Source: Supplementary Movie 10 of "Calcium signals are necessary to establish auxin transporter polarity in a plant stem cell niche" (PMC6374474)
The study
The authors image dissected inflorescence shoot apical meristems (SAMs) of Arabidopsis, stimulate them mechanically, and use calcium-blocking chemicals to ask how calcium, the auxin transporter PIN1 and microtubules respond.

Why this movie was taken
Prodding with a glass pipette often wounds the SAM, so the authors built a device for a non-injurious stimulus. A glass coverslip on a micromanipulator is pressed down onto a cultured SAM from above and then released. The SAM expresses R-GECO1 (red), a reporter of cytoplasmic calcium that is brighter when calcium rises. No inhibitor treatment is mentioned. It is a single-panel confocal movie, probably one optical plane. The printed clock runs from 00:01 to 00:50, read as min:s, about 1 s per frame. The red scale bar has no stated length. The times of pressing and release are not given, and no label says which of the rounded structures is the SAM. The tissue may move or shift in focus as the coverslip moves.

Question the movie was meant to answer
Does the calcium signal change when the SAM is pressed or released, and if so when and where?

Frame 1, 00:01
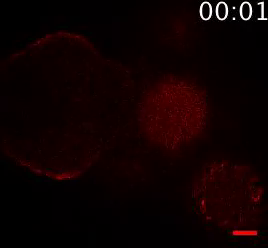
The shoot apical meristem is a small dome of dividing stem cells that builds flowers on its flanks, where the transporter PIN1 gathers auxin. Its cells are glued together by shared walls and pressurised by turgor, so an outside load changes wall and membrane tension across many cells at once. Plant cells keep cytosolic calcium very low by pumping it into the vacuole, the ER and the wall space. Opening channels therefore raises it within seconds, and in other plant tissues touch does this, probably partly through stretch-sensitive channels. Pressing and releasing the coverslip asks whether the meristem reads a load that does not wound it, and whether it responds to the load, to its removal, or to both.

The compact middle dome is probably the meristem, and its larger neighbours are probably flower buds. Its R-GECO1 signal is dim and fairly even, with no bright patch or front, which fits resting calcium. The large neighbour shows reporter mainly along its outer cell layer, and the other has a few bright edge spots that could be locally high calcium or uneven expression. Because the optical plane cuts each organ at a different depth, their brightness cannot be compared as calcium level. Nothing yet shows whether the coverslip is touching.

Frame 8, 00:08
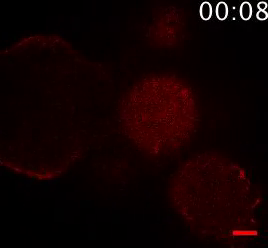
The whole apex is being pushed, but its cells show no clear calcium response yet. The organs stay almost still until about 00:05, drift at 00:06 to 00:07, then by 00:08 the meristem and its neighbours have shifted together toward the large bud's side. A shared shift like this suggests the coverslip has touched and is tilting the stem, although movement of the sample or stage could look the same.

The presumed meristem now has a wider profile, its small neighbour is more evenly filled, and another organ is coming into view. The dome may be flattening under load, which would stretch or squeeze its walls, but tilting through a fixed optical plane would also bring different cells into view. R-GECO1 stays dim across the dome. One brighter spot on its flank appears only at 00:08, so it could be a local calcium rise or a newly sectioned cell. If pressing has begun, any broad response has not yet followed.

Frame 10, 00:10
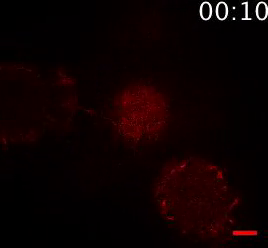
The apex is still being displaced, probably by the coverslip, and no broad calcium rise has followed. The meristem and the bud beside it keep moving together toward the large bud's side, while the meristem's profile shrinks by about 40%, the large bud's section falls by nearly half and the far organ fades from view. Pushing several organs down through a fixed optical plane would do this, because the plane then cuts nearer their narrow tips. A focus change would look similar. The narrowing weakens my suggestion that the wider profile at 00:08 meant flattening.

R-GECO1 looks slightly brighter and patchier in the smaller profile, mostly on the flank away from the far organ, but a section nearer the surface could explain that without more calcium. The flank spot from 00:08 is lost by 00:09, so it was either very brief or left the plane. More bright spots now line the neighbouring bud's edge, which could be local calcium rises in surface cells or newly sectioned epidermis. If this is the load, the meristem's calcium has not clearly answered it yet.

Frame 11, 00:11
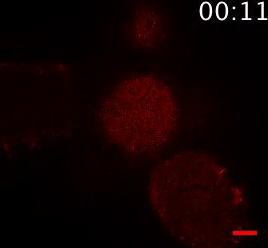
The apex has abruptly changed height or shape, and its calcium still shows no clear response. Within one second the meristem's profile becomes much wider while its centre barely moves, the neighbouring bud's section enlarges, and the far organ returns to view. This reverses the trend up to 00:10, as expected if the tissue sprang back up through the plane and was cut nearer its broad base. Turgid, walled cells recoil elastically, so the coverslip may have eased off. Flattening against the glass could also widen the dome, and a focus change could mimic either.

R-GECO1 is now more even across the meristem and no brighter than before, so the flank patchiness at 00:10 was probably a sectioning effect. The spots along the bud's meristem-facing edge have largely gone, while a cluster remains on its far side. Plant calcium rises usually take several seconds to clear, so such a sudden loss also favours a change of plane over calcium signalling.

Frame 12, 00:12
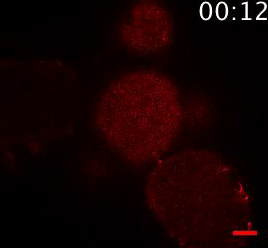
The apex is still changing height relative to the optical plane, and its cells have not yet raised calcium broadly. The meristem's profile widens again until it nearly meets the neighbouring bud, the far organ grows from a small patch into a broad disc, and faint signal appears on two of the meristem's flanks. Those are probably young flower primordia, which sit lower than the dome's tip and would support calling it the meristem. Several organs enlarging together fits tissue rising through the plane better than the dome alone flattening, so the coverslip is probably lifting, though a focus change remains possible.

R-GECO1 fills the larger meristem section evenly at about its earlier brightness, so more cells are in view without clearly more calcium per cell. The bud's far edge has sharper bright spots, and one appears at its boundary with the meristem. These could be local calcium rises in surface cells, but they change along with the section. If this is release, any calcium response to it is still to come.

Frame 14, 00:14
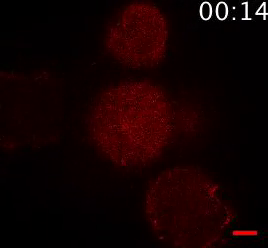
The apex is tilting and sliding again while its calcium stays near rest. The meristem and far organ move toward the large bud, mostly after 00:13, and the gap between the meristem and the neighbouring bud opens. The organs no longer change section together: the far organ enlarges, while the meristem and neighbouring bud narrow slightly and one faint flank primordium fades. A stem leaning through the optical plane explains this mixture better than simple rising, so my suggestion at 00:12 that the coverslip was lifting is now weaker; it may still be pressing.

R-GECO1 remains broadly dim across the meristem, only about a tenth brighter than at 00:13, but a small brighter patch near its middle stands out at 00:14. Local channel opening could raise calcium in a few cells, yet the patch is absent at 00:13 and tilt could expose brighter cells. Persistence or spread to neighbours would favour real signalling. A second bright patch at the meristem's lower edge resembles one seen there in several earlier sections, so it is probably a constantly bright surface cell or feature that comes and goes with the plane. The neighbouring bud's edge spots shift with its contour, so they probably reflect sectioned surface cells rather than a calcium wave.

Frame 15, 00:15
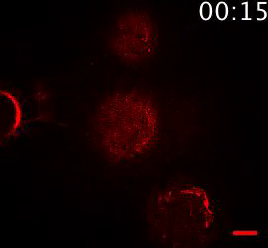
The apex is probably being pushed down again, and this brings the first candidate calcium signal, in surface cells more than in the meristem's interior. Within one second the meristem, far organ and neighbouring bud all narrow, and the meristem's faint flank primordium disappears, as expected if the plane now cuts nearer their tips. A focus change could do the same.

R-GECO1 now forms a brighter crescent along the meristem's flank facing away from the large bud, with similar edges on the far organ and neighbouring bud. Bending could load that side of each organ and open channels there, but tilt would also expose the epidermis on one shared side. The large bud's broad, dim section gives way to a small, intense arc, possibly its epidermis near the tip; calcium rise, high expression or a reflecting surface could explain it. The meristem's central patch at 00:14 has gone, which weakens it as a signal. Persistence of the crescent, or spread inward, would favour calcium.

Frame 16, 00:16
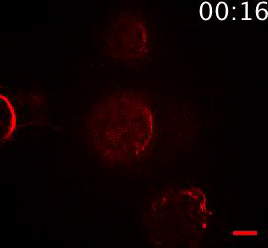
The stem is probably still leaning, and calcium is not spreading into the meristem from its surface. The meristem, far organ and both buds slide together toward the large bud's side, with little further change in the meristem's width. Its R-GECO1 crescent at 00:15 sharpens into a thin line along the same flank while the interior dims, and the far organ gains a similar line on the same side.

Cytosol is pressed into a thin layer only where a large vacuole fills the cell, and meristem cells have small vacuoles, so a calcium rise there should fill whole cells. A line this thin is more likely the outer surface of the epidermis cut steeply by the plane, with deeper tissue dimmed by scattering. Calcium confined to surface cells on the bent side remains possible. My test at 00:15 was too generous, because a sustained tilt would also make the crescent persist. The large bud's intense arc moves with the organ at similar strength, so it looks like a steady surface feature.

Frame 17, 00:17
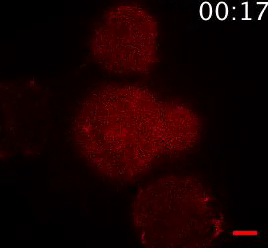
The apex has probably sprung back up as the coverslip eased off, and its young tissues show no convincing calcium rise yet. Within one second the meristem and far organ widen, and a small flower primordium reappears, joined to the meristem's flank away from the large bud. That fits a plane now cutting nearer the organs' bases, though a focus change could do the same. The attached primordium strengthens the case that this dome is the meristem.

R-GECO1 fills the meristem, primordium and far organ more brightly than at 00:16, but the neighbouring bud's interior brightens too, by about half. The section at 00:16 was unusually dim in both organs, and compared with 00:14 the meristem's core is only about a tenth brighter. Less scattering or a better-focused section therefore explains most of the change. Calcium entering many cells at once could add a small part, and further brightening in a steady section would favour that.

The meristem's thin line and the large bud's arc vanish together, which supports surface sectioning or reflection over calcium; calling the arc steady at 00:16 was too strong.

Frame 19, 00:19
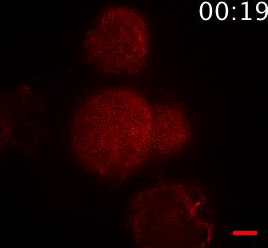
The apex pauses and is then pushed or tilted again, and its young tissues still show no growing calcium response. From 00:17 to 00:18 the organs barely change section, which gives the steadier view I wanted, yet R-GECO1 in the meristem and primordium does not clearly brighten. That weakens the rise I suggested at 00:17, although one second is short and a slow rise could still follow.

By 00:19 all the organs slide toward the large bud's side, the meristem narrows slightly, and a groove separates it from its primordium. The plane probably now cuts above their shared base, where the boundary crease divides them, so the coverslip may be pressing again; a focus change could look similar.

The spot on the meristem's flank facing the large bud lasts through 00:18, then disappears as the section changes, so it was probably a locally bright cell leaving the plane. The neighbouring bud's irregular bright edge also changes with its contour, with no spread into its dim interior.

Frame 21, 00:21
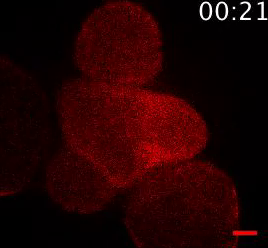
The apex has probably sprung up as the coverslip eased off, and the attached flower primordium now gives the strongest candidate calcium rise so far. At 00:20 the primordium's section is already joining the meristem's more broadly. By 00:21 every organ is much wider, the gaps close and another dim organ appears beside the meristem, as expected if the plane cuts near their bases. Squashing or refocusing could also widen them.

R-GECO1 brightens across the primordium between 00:20 and 00:21, most strongly where it joins the meristem, especially on the side facing the neighbouring bud. The meristem's interior dims and the buds stay dim, so a general gain in light does not explain it. A deeper cut should lose light to scattering, so brightening there favours calcium. The folded boundary may concentrate strain and open channels, but newly sectioned, strongly expressing cells remain possible. Spread from the boundary into the meristem while the outlines hold still would be the decisive test.

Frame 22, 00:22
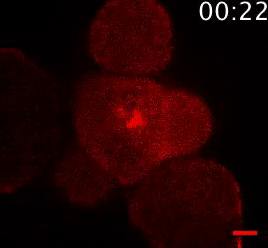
A few cells near the meristem's centre have probably raised calcium sharply, the clearest local candidate so far. A compact, intense R-GECO1 patch with a fainter satellite appears between 00:21 and 00:22, while the tissue around it stays dim. The meristem and its primordium keep a similar broad section but shift away from the large bud, and a gap reopens below the far organ, so the stem is still moving. Pressure on the dome, or its removal, could open channels in the most strained cells first. The patch could instead be strongly expressing cells entering the plane, or light reflected where glass meets the dome. A weaker central patch at 00:14 vanished within a second, so persistence and outward spread matter here.

The primordium dims within this second, leaving a trace of brightness at its boundary facing the neighbouring bud. Calcium rarely clears so fast, so my 00:21 reading of a rise there was probably too strong, and a changed section explains it better.

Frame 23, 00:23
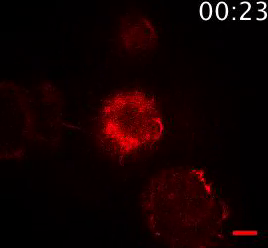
The meristem's outer cells have probably raised calcium, the strongest candidate response so far. Between 00:22 and 00:23, R-GECO1 becomes intense in a band several cells wide around a dimmer centre, strongest on the flanks facing the large bud and the neighbouring bud. Every organ's section narrows at once and the gaps reopen. The plane may now cut nearer the tips of pushed-down organs, or organs flattened at 00:21 to 00:22 may have rounded up on release, so this frame cannot tie the signal to load or release.

A plane change alone fits less well: equally narrow meristem sections at 00:10 and 00:16 had no such broad band, and the narrowed far organ stays dim. Strongly expressing outer layers remain possible. The central patch has gone, so spread outward from it is unproven. The thin arc on one flank and the neighbouring bud's jagged edge probably mark surface. A band that survives the next change of section would favour calcium.

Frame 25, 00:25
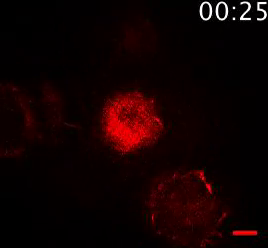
The meristem has very probably raised calcium across many cells, and the rise is now filling inward. Its section shrinks by about a sixth to 00:24 and then stays still, yet the R-GECO1 band survives, its separate patches facing the large bud and the neighbouring bud merge into one broad crescent, and the centre doubles in brightness between 00:23 and 00:25. The large bud's interior does not brighten, so brighter imaging overall does not explain it. The neighbouring bud's interior does brighten, by about a quarter, which may be a weak calcium rise of its own.

Calcium probably rises first in the outer cells on the flanks facing those two buds. Inner cells and those toward the opposite flank follow about 2 s later, either through a signal passed from their neighbours or by responding more slowly to the strain themselves. No sharp front separates these possibilities. A small drop of the dome could also help fill the centre, by cutting a bright outer shell nearer its tip; the far organ's fading, the shrinking flank arc and the smaller section at 00:24 show the plane has shifted somewhat.

Brightening continues after the large movements stop, so calcium outlasts the motion, but whether the coverslip is holding or has lifted remains unclear.

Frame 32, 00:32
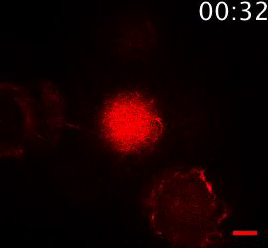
The meristem has now raised calcium across almost its whole section, making a true physiological response much more likely than a section change. R-GECO1 closes over the dim centre by about 00:27, fills the dome by 00:29, then stays high through 00:32. Meanwhile, the meristem and both buds hold nearly the same outlines, which makes the small drop of the dome I allowed at 00:25 a weak explanation.

Inner cells and the side away from the neighbouring bud therefore lag the first outer cells by about 2 s. Cell-to-cell relay or slower channel opening in those cells would both fit, and no sharp front separates them. The plateau could be calcium entry balancing removal by pumps, or a reporter or display near its ceiling. The lower rim looks slightly dimmer than at 00:25, so outer cells may be starting to recover first.

The neighbouring bud answers weakly too: a diffuse patch inside it brightens to about a third above its 00:23 level by 00:27, then starts to fade. Its outline holds still and the gap between the organs does not brighten, so a small calcium rise fits better than motion or stray light. The large bud's interior hardly changes. The response is therefore strongest in the meristem but not confined to it, perhaps because the meristem took most of the strain. A small lobe on its flank stays dimmer. With no new large movement, the rise looks like a delayed response to the earlier disturbance, but load and release remain unresolved.

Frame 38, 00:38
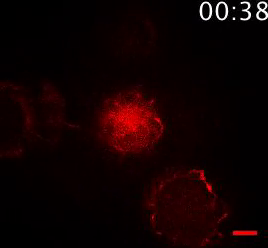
The meristem's cells are now clearing calcium, so the rise is a transient. R-GECO1 stays high until about 00:33, fades first along the flank facing the neighbouring bud, turns patchy at 00:35, and by 00:38 that lower half is dim while the centre and the opposite side stay brighter. The meristem's outline holds still and the large bud keeps its brightness, so neither bleaching nor a focus change explains the loss. The weak patch inside the neighbouring bud fades over the same seconds, as expected if it too is a small calcium pulse.

Channels have probably closed while calcium pumps and exchangers return calcium to the vacuole, ER and wall space. The flank facing the neighbouring bud, among the first to rise, recovers early, while the late-filling centre keeps its signal longest. That fits each region running a similar pulse started at a different time, although a centre near the signal's ceiling could hide an earlier fall. Recovery suggests the cells still control their calcium, but wounded tissue can also show transients. The flank lobe's thin arc persists in place, so it is probably surface rather than calcium.

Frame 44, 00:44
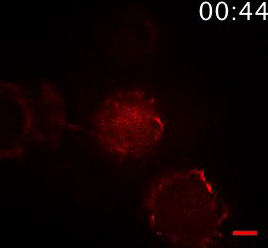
The meristem's last high-calcium cells are now recovering, and the whole dome is approaching a uniform low level. R-GECO1 halves in the centre and on the side away from the neighbouring bud. The flank facing that bud, already dimmer at 00:38, also keeps falling, so every region is still clearing. By 00:44 only a modest central excess remains. The outline holds and both buds now keep their brightness, so this is still calcium clearance rather than bleaching or a section change.

The bright region fades in place without lighting up new cells, so pumps and exchangers are probably outpacing entry in each cell and no relay continues. Purified R-GECO1 loses its calcium-bound signal with a half-time of about 0.12 s (PMC3586699), so this decline over several seconds mostly reflects the cells' own removal.

Calcium does not rise a second time in the early-recovering flank. No cell group stays intensely bright, which favours a reversible response over lasting damage but does not exclude mild wounding. Because the starting section differed, full return to rest cannot be judged.

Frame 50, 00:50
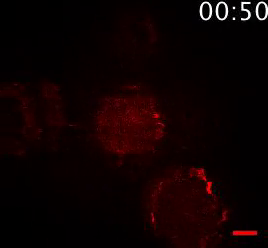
The meristem has cleared nearly all its excess calcium, completing a single pulse. From 00:44 to 00:49 the faint central R-GECO1 excess sinks into a nearly even, dim level while the outlines hold and no region rises again, so removal by pumps and exchangers probably nears balance with leak. The mean brightness is now about what it was in a similar-sized section at 00:01 to 00:05, although the centre is still slightly higher. The broken flank arc and blocky edges at 00:50 are probably video compression, not cell damage.

The whole pulse lasted about 25 s: outer cells by 00:23, the centre by about 00:29, then a fall from about 00:33. Each region stayed above half its rise for roughly 13 to 16 s.

No large movement follows 00:23, so if the movie includes the release, it probably came by then, and the rise would accompany or follow release. Two things argue against that certainty. The last large movement narrowed every organ, as a push through the plane would, and the meristem still sits more than half its width from where it began, so the coverslip may still be holding it. Even recovery fits a stimulus that did not injure, but viability was not tested, and a few seconds near baseline cannot show whether the cells could respond again.

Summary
The shoot apical meristem is a dome of turgid cells joined by shared walls, so a load on its surface strains many cells together. Calcium is normally kept low in the cytosol. Opening channels, probably some of them stretch-sensitive, lets it in, and pumps and exchangers then remove it. One plant candidate, MCA2, is opened directly by membrane tension (PMC8526687), but this movie does not identify the channel.

From 00:01 to 00:05 the presumed meristem rests with dim R-GECO1. From 00:06 to 00:22 the apex repeatedly shifts and changes section, probably under the coverslip, without a convincing sustained rise. A compact central patch at 00:22 is ambiguous. At 00:23 calcium very probably rises in a broad outer band. The dim centre fills by about 00:29 while the outline is nearly still, so a section change is an unlikely cause. The neighbouring bud's interior rises weakly at the same time, peaking near 00:27. The meristem's signal stays high until about 00:33, then fades, first on the flank facing that bud and last in the centre. By 00:49 it is low and nearly even, close to its starting brightness. This is one transient of about 25 s, and its recovery suggests the cells kept control of their calcium.

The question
The movie answers this partly. It shows clearly that calcium changes in the meristem: the outer cells rise at 00:23, the signal fills inward from 00:25 to 00:29, and it clears from about 00:33 to 00:49, nearly all in a steady section. The neighbouring bud shows a much weaker pulse, and the large bud's visible interior none.

It does not show whether pressing or release is the trigger. The last large movement coincides with the rise at 00:22 to 00:23. If the movie includes the release, as its purpose implies, it probably came by then, which would favour release. But that movement narrows every organ, as a firmer push would, and the meristem never returns to its starting position, so the coverslip may still be holding it. In the paper's movie labelled pipette withdrawal, calcium rises on one flank within about 2 s and then crosses the dome, so unloading is a plausible trigger but not a proven one here. Before 00:23, changing sections could hide or mimic small signals.

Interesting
First, the rise starts on the flanks facing the two buds and reaches the centre and opposite side about 2 s later, and the flank facing the neighbouring bud recovers about 3 to 4 s before them. Cells may relay a signal, or each may answer local strain at its own delay. The order is fairly certain, its cause is not. Fast volume imaging, with and without plasmodesmata blocked, could separate them.

Second, the neighbouring bud pulses by only about a third while the meristem's centre roughly triples. Young dome cells may be more sensitive, or simply took more strain, or the bud was cut at a depth that hides its response. I am moderately sure the bud's rise is real, because its outline and the gap between the organs do not change. Pressing each organ separately with measured force, using a ratiometric calcium reporter, would test this.

Third, repeated displacement up to 00:21 raises no sustained calcium, then one large pulse follows. The cells may need a threshold strain, accumulated loading, or unloading. I am unsure, because contact is never visible. Marked press and release times with different forces, hold durations and repeats would tell these apart.

